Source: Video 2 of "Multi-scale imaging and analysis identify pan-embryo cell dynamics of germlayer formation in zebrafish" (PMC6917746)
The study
The authors use a custom four-lens light sheet microscope to film whole living zebrafish embryos during gastrulation, with fluorescent reporters that let them assign cells to germ layers, and then track the cells.

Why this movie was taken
It shows the layers of a wild-type, triple transgenic embryo in separate panels. The reporters are h2afva-mCherry (all nuclei), mezzo:eGFP (mesendoderm, cytoplasmic) and sox17:H2B-tBFP (endoderm, nuclear). Layers were separated by subtracting channels. Left, cyan: epiblast, later prospective ectoderm, meaning cells with the nuclear marker but without mezzo signal. Middle, red: mesendoderm. Right, yellow: endoderm; the paper notes that some early yellow spots are non-specific signal. Four views were fused at each time point. The bar below runs from 4 to 18 hours post fertilization (hpf), with time points about 2 min apart. No scale bar or orientation is printed in the frames.

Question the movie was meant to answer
When and where does the signal of each germ layer appear, and how are its cells distributed in the embryo over time?

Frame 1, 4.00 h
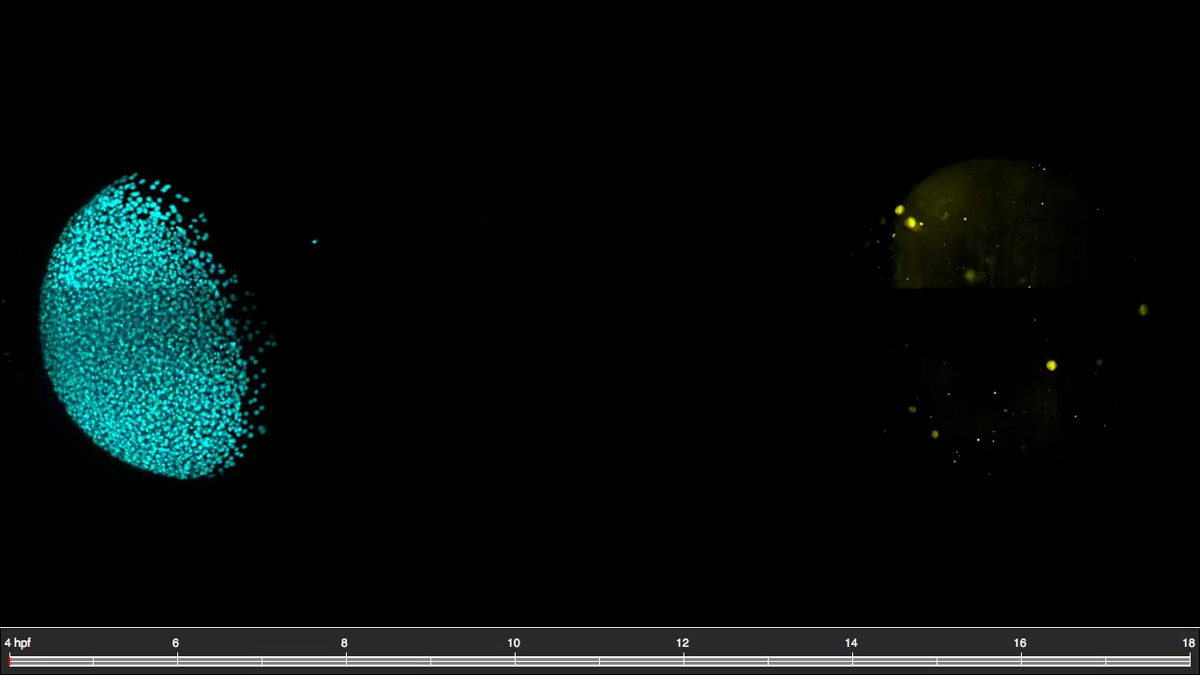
The zebrafish embryo at this stage is a cap of blastoderm cells sitting on one large yolk cell. Between them lies the yolk syncytial layer, a rim of nuclei sharing yolk cytoplasm. In zebrafish generally, Nodal signals from this layer and the blastoderm margin induce marginal cells to become mesendoderm, switching on mezzo; the strongest signalling favours endoderm, which turns on sox17 through Sox32. The blastoderm then spreads over the yolk by epiboly while mesendoderm internalizes at the margin, leaving the epiblast outside to form ectoderm. The three reporters will show when each fate becomes visible and where its cells go.

At 4 hpf the blastoderm has thousands of h2afva-mCherry nuclei packed into a cap, with the yolk beyond its margin almost free of them, so epiboly has barely begun. The sparser nuclei along the margin are probably yolk syncytial or marginal surface-layer nuclei. No mezzo signal is visible, so every nucleus falls into the "epiblast" class by subtraction, including future mesendoderm. Induction may already be under way, since eGFP must accumulate and mature before it shows. The scattered spots and haze in the sox17 channel follow no marginal pattern and precede mezzo, so they are most likely non-specific signal and yolk autofluorescence rather than endoderm.

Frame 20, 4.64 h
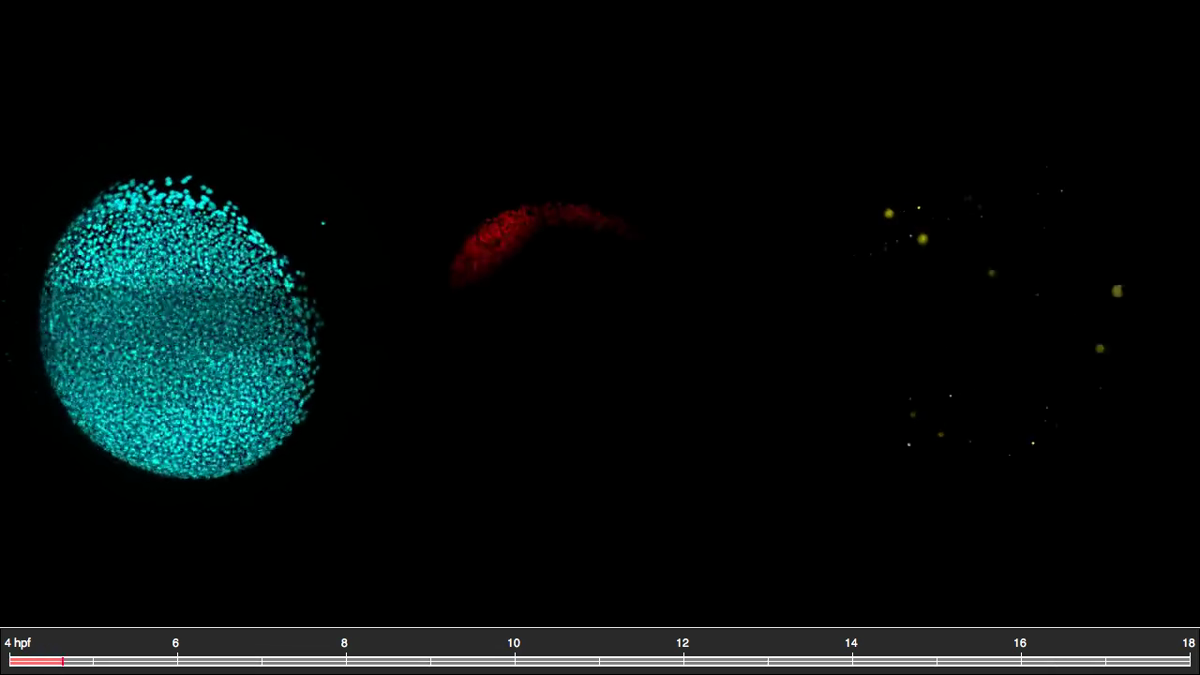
Mesendoderm fate is becoming visible while the blastoderm turns to face the observer. The first faint mezzo:eGFP appears at about 4.1 hpf in one sector of the blastoderm. It then brightens and extends as a narrow band, apparently along the margin, rather than rising across the whole cap. This fits marginal Nodal induction that starts in one sector and spreads. In zebrafish, maternal β-catenin gives the dorsal margin an early lead in Nodal expression, so the patch probably marks the future dorsal side. Its sharp lower edge falls near the fusion seam, so unequal sensitivity between views may exaggerate the asymmetry.

The blastoderm margin seems to advance over the yolk, but most of this is the whole embryo rolling animal pole forward. Nuclei across the middle of the cap shift the same way, by about 40% of the embryo's radius, whereas epiboly alone would spread them apart from the animal pole. As generally known for doming, deep cells probably intercalate outward as the yolk bulges up, but the roll hides any thinning or widening of the cap.

The sox17 channel gains no patch matching mezzo. Its haze fades and the surviving spots stay scattered, supporting a non-specific origin. Endoderm is not yet detectable.

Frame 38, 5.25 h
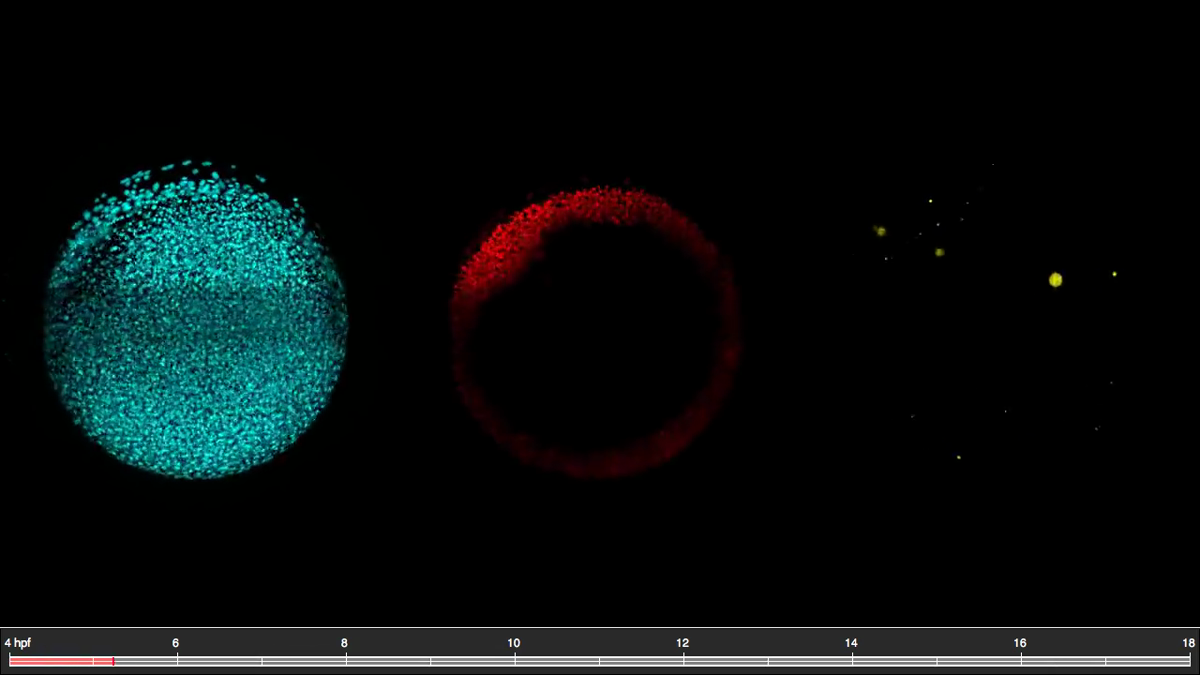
Mesendoderm induction now encircles the blastoderm. The first mezzo-positive sector brightens and lengthens, but at about 4.84 h a separate faint arc appears on the nearly opposite margin. Signal then fills the gaps, giving a continuous ring by about 5.14 h. This corrects my earlier picture of simple spread from one sector: marginal cells probably respond to Nodal locally around the yolk syncytial layer, with the first sector ahead. In zebrafish, maternal Eomesa can activate the Nodal gene ndr1 around the whole margin, while the maternal β-catenin pathway adds a dorsal lead and Nodal feedback strengthens it (PMC9178097). Cells migrating from the first sector would not explain a separate arc. That sector stays brightest and broadest, consistent with a dorsal lead, though the fusion seam still affects its edge.

The epiblast loses marginal nuclei where mezzo is strongest because those cells are reclassified, not because they have visibly internalized. Sparse nuclei remaining outside are probably surface-layer or yolk syncytial. The embryo keeps rolling animal pole forward, so the cap filling the outline is mainly a change of view and says little about epiboly.

In the sox17 channel, one large spot brightens and drifts against the near-side nuclei, as expected for a far-side, yolk-associated spot; it is probably non-specific. Endoderm is still not detectable.

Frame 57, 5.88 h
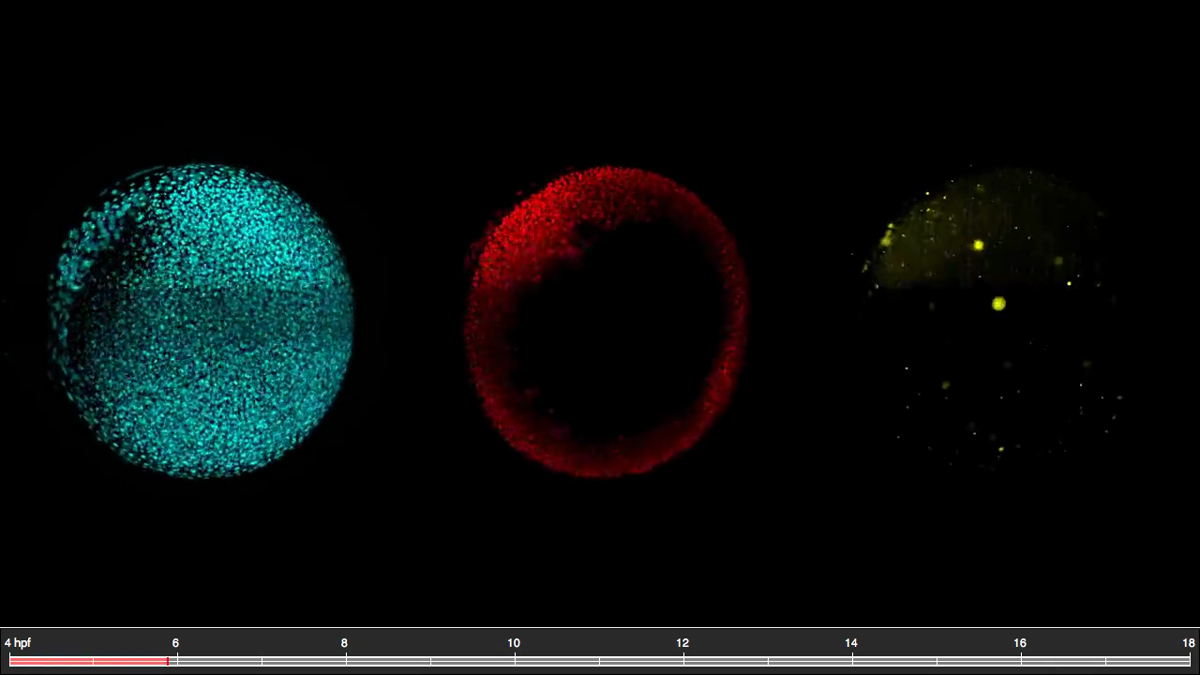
The mesendoderm is thickening into a germ ring, broadest in its leading sector. There the mezzo-positive band widens and its inner edge turns ragged by about 5.68 h, with cells ahead of the main front. The timing suits the start of internalization and animal-ward migration of hypoblast beneath the epiblast, but this view cannot show either yet: mezzo-positive cells and the epiblast shift together as the embryo completes its roll, by roughly 15°. Newly detectable mezzo in less marginal cells could widen the band too. The rest of the ring brightens and becomes more granular, so later-responding margin is catching up.

The epiblast class empties alongside the widening mezzo sector, leaving large, sparse nuclei outside the gap, probably enveloping-layer or yolk syncytial. Other outermost nuclei slip behind the outline, which the roll explains at least as well as the margin passing the embryo's widest point.

In the sox17 channel, haze and many spots appear at once at about 5.72 h, including far from the margin. This abrupt, seam-bounded change suggests altered detection or display. A few spots near the strongest mezzo sector could be early endoderm, but remain unproven.

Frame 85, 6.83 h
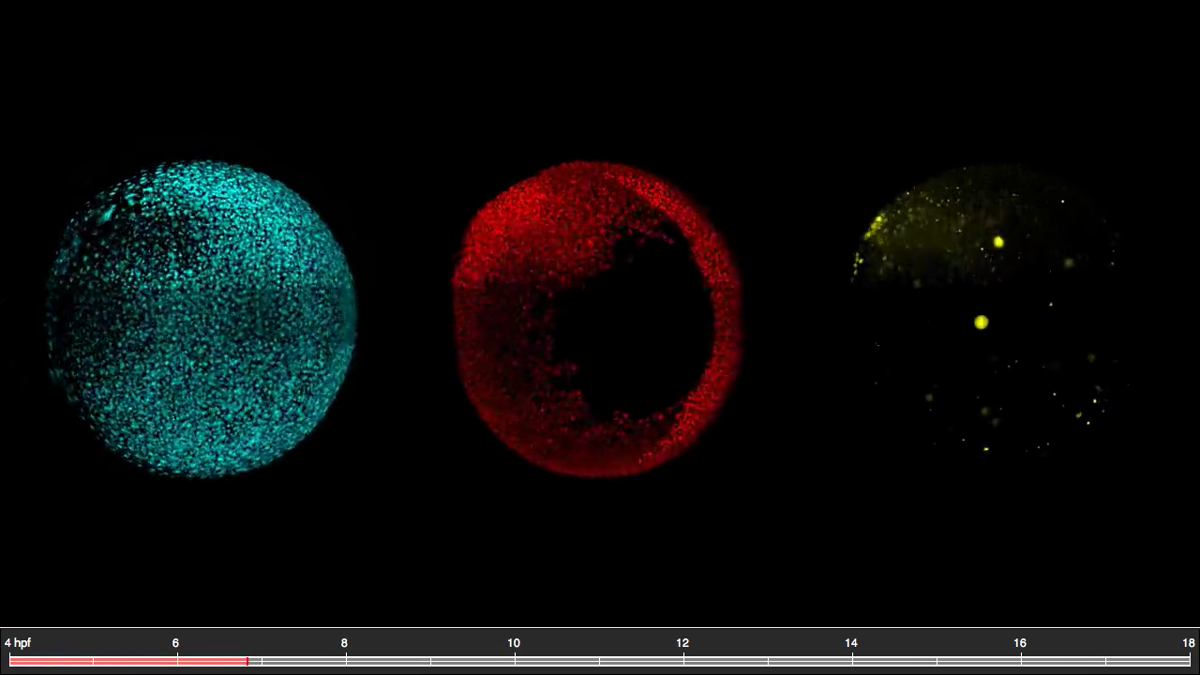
Internalized mesendoderm is now probably spreading toward the animal pole beneath the epiblast. The broad leading sector, likely the dorsal side at shield stage, keeps pushing its edge inward, while individual mezzo-positive cells appear ahead of it and along the adjoining margin from about 6.2 h. The mezzo-positive front and the epiblast nuclei over it now move in opposite directions, front cells toward the animal pole and epiblast toward the margin. Reporter brightening or whole-embryo rotation alone would not produce this, so active migration is favoured. The opposite margin brightens into a narrow, sharp-edged band that moves inward as a whole; this is probably the far-side margin advancing by epiboly, seen through the embryo, and says little about internalization there.

Small mezzo-negative nuclei gradually occupy much of the former gap in the epiblast class, over the same sector. This suggests that epiblast is moving over the internalized layer during epiboly, making two stacked layers. The large outer nuclei have mostly passed out of sight.

In the sox17 channel, small spots accumulate at the outer edge of the strongest mezzo sector. Early endoderm or dorsal forerunner cells, which also express sox17, are plausible. The large, isolated drifting spots still look non-specific.

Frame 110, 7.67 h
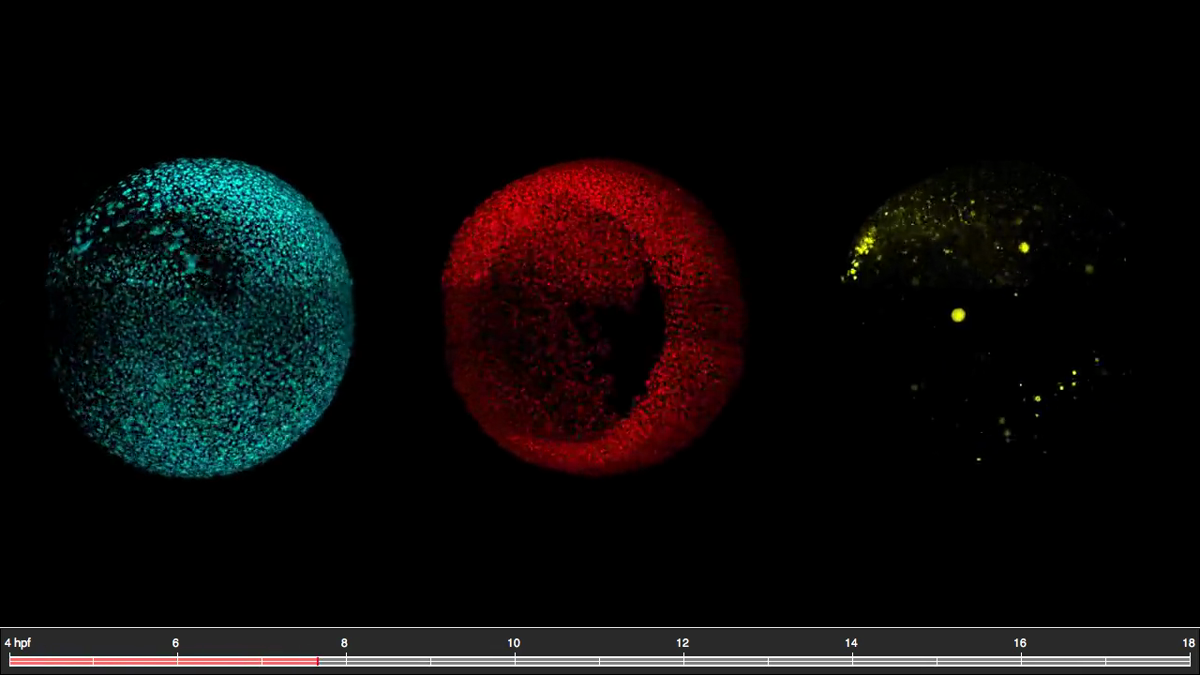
Two movements now proceed at once: mesendoderm migrates over the animal side while the blastoderm margin probably closes over the vegetal yolk. The ragged hypoblast front from the leading, likely dorsal sector keeps crossing the mezzo-free area, joined by scattered cells from adjoining margin. In the opposite direction, and faster, the smooth band sweeps inward as a coherent arc, and by 7.67 h a bright, oval mezzo ring encloses dimmer, looser cells. Opposed movement in the same place supports reading the arc as the far-side margin seen through the embryo. Only a crescent looks mezzo-free by then, but part of the animal side may be uncovered and merely hidden by the far-side band.

Large mezzo-negative nuclei emerge from about 7.4 h along the leading sector, perhaps enveloping-layer or yolk syncytial nuclei near that margin. A small gap in the epiblast class appears at the leading sector's tip, probably because strong mezzo signal there subtracts overlying nuclei.

The sox17 cluster at the leading margin brightens and gains spots, strengthening the case for endoderm or forerunner cells. Small spots opposite move inward near the oval's edge, possibly marginal endoderm, though non-specific signal carried by tissue remains possible.

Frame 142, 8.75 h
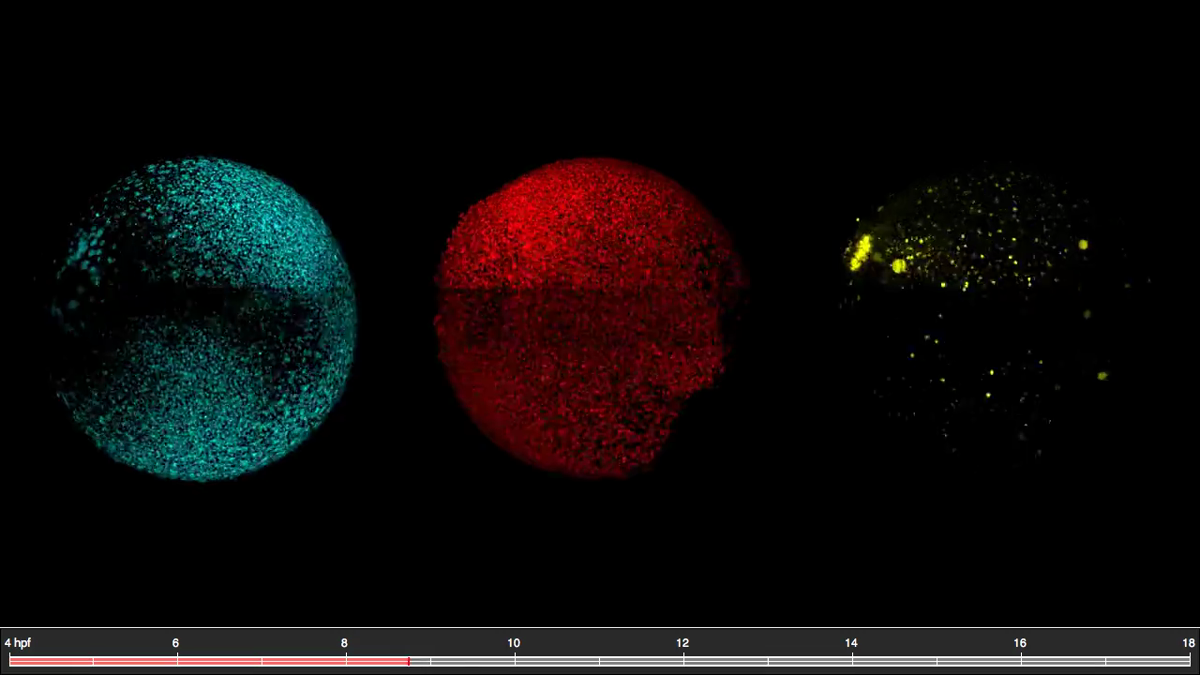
Epiboly is carrying the margin towards closure over the vegetal yolk while the whole embryo rolls, bringing part of its animal side into profile. The smooth mezzo-positive edge sweeps steadily toward the likely dorsal sector, shrinking the oval to a trace by 8.75 h. The roll contributes, since near-side epiblast and a far-side yolk spot drift in opposite directions, implying a turn of roughly 25–30°. From about 8.2 h, a ragged mezzo-free gap appears near the outline, still covered by epiblast nuclei. It is more likely the animal region that mesendoderm has not yet reached, formerly masked by the far-side margin, than an area mesendoderm is leaving.

The epiblast class empties at the tip of the dorsal mesendoderm, and by 8.75 h the gap is a band running back along the presumptive axis. Dense mezzo-positive cells lie there, so subtraction probably removes overlying nuclei; the epiblast need not have gone.

The sox17-positive row at the dorsal margin gathers into a compact cluster, favouring dorsal forerunner cells, which in zebrafish stay at the closing margin and later build Kupffer's vesicle. More small sox17 spots disperse over the dorsal half; this now looks like genuine endoderm, known to scatter before converging (PMC5450312). Their scarcity beyond the seam may reflect weaker detection.

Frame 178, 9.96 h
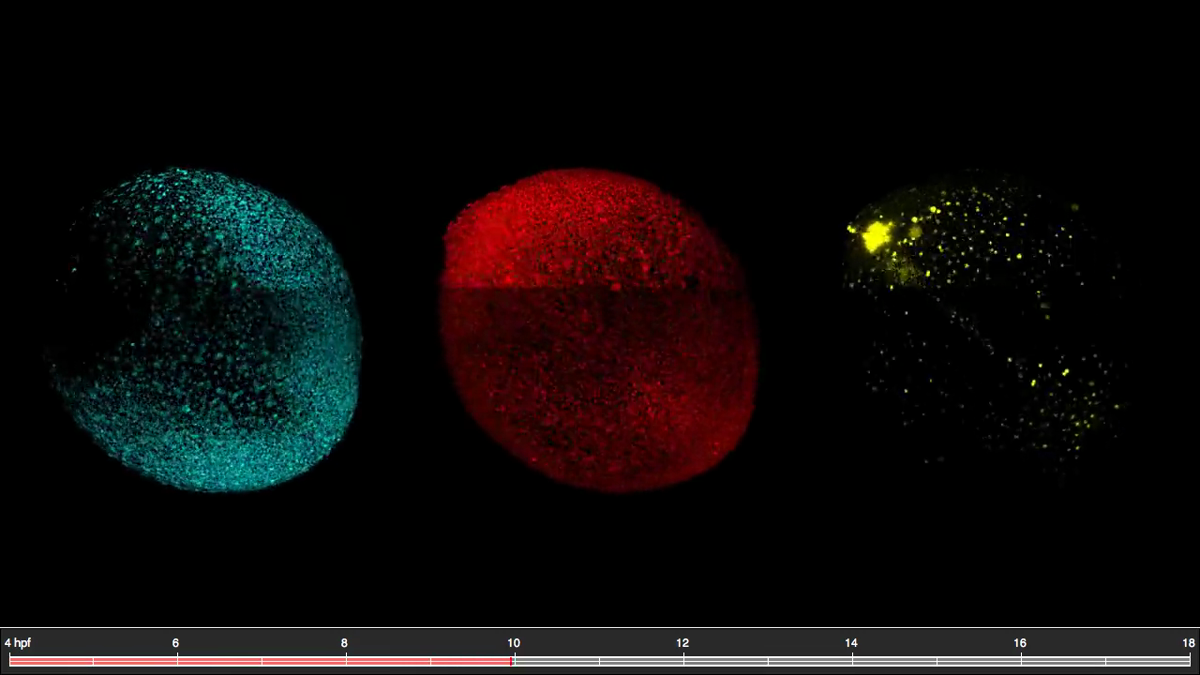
Epiboly appears essentially complete and the embryo is lengthening into a body axis, as expected near bud stage. The round outline becomes oval, with one end at the sox17 cluster, probably the tailbud, and the other bulging on the opposite side, probably the future head. The mezzo-free gap there narrows and is filled by about 9.35 h, probably as migrating anterior mesendoderm reaches the last uncovered part of the animal side.

The epiblast redistributes steadily: small, crowded nuclei concentrate in a broad arc around the presumed head end, leaving larger, sparser nuclei between its arms. This fits convergence and thickening of the neural plate, with thinner epidermal or enveloping-layer cells left behind, though fate is not labelled.

The elongated sox17 cluster rounds up, as forerunner cells do before building Kupffer's vesicle. Other sox17-positive nuclei accumulate toward the bulging end from about 9.35 h, probably anterior endoderm gathering there, although improved detection could add to their number.

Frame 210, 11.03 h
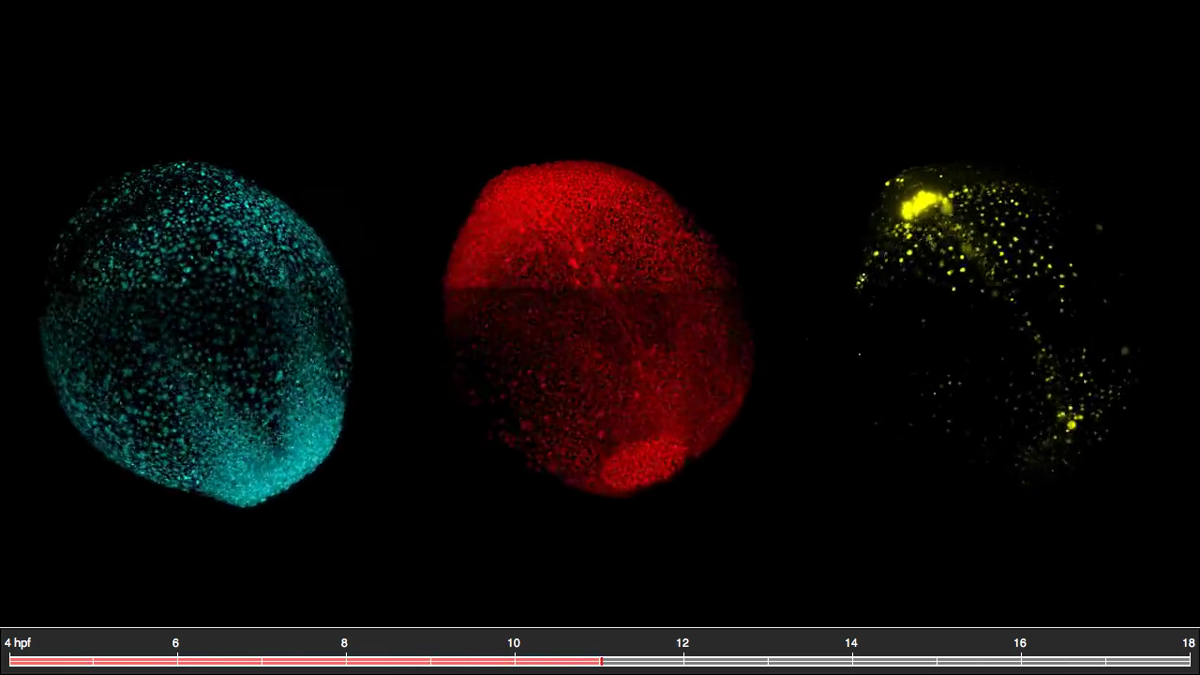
Convergence is gathering the germ layers onto the body axis as segmentation begins. Mezzo-positive cells at the presumed head end become, from about 10.3 h, a dense, sharply bounded oval, probably the polster, the anterior prechordal mesendoderm that in zebrafish forms the hatching gland. Its position supports my head assignment. A faint mezzo streak, clearest by 11.03 h, runs from it toward the tailbud, probably axial mesoderm including notochord, while one flank is progressively depleted of mezzo-positive cells. The oval and tail cluster also shift together around the embryo, so rotation contributes.

The epiblast's broad crowded arc narrows steadily around the head end, consistent with neural plate condensing into a keel. Large, sparse nuclei, probably epidermal or enveloping-layer, appear over the previously empty flank; ectodermal spreading, or fading mezzo that no longer subtracts them, could explain this.

The sox17 cluster elongates but stays together, and no Kupffer's vesicle lumen is visible. Scattered endoderm thins on the depleted flank and concentrates along the tail–head path, favouring convergence, though weak detection there remains a caveat.

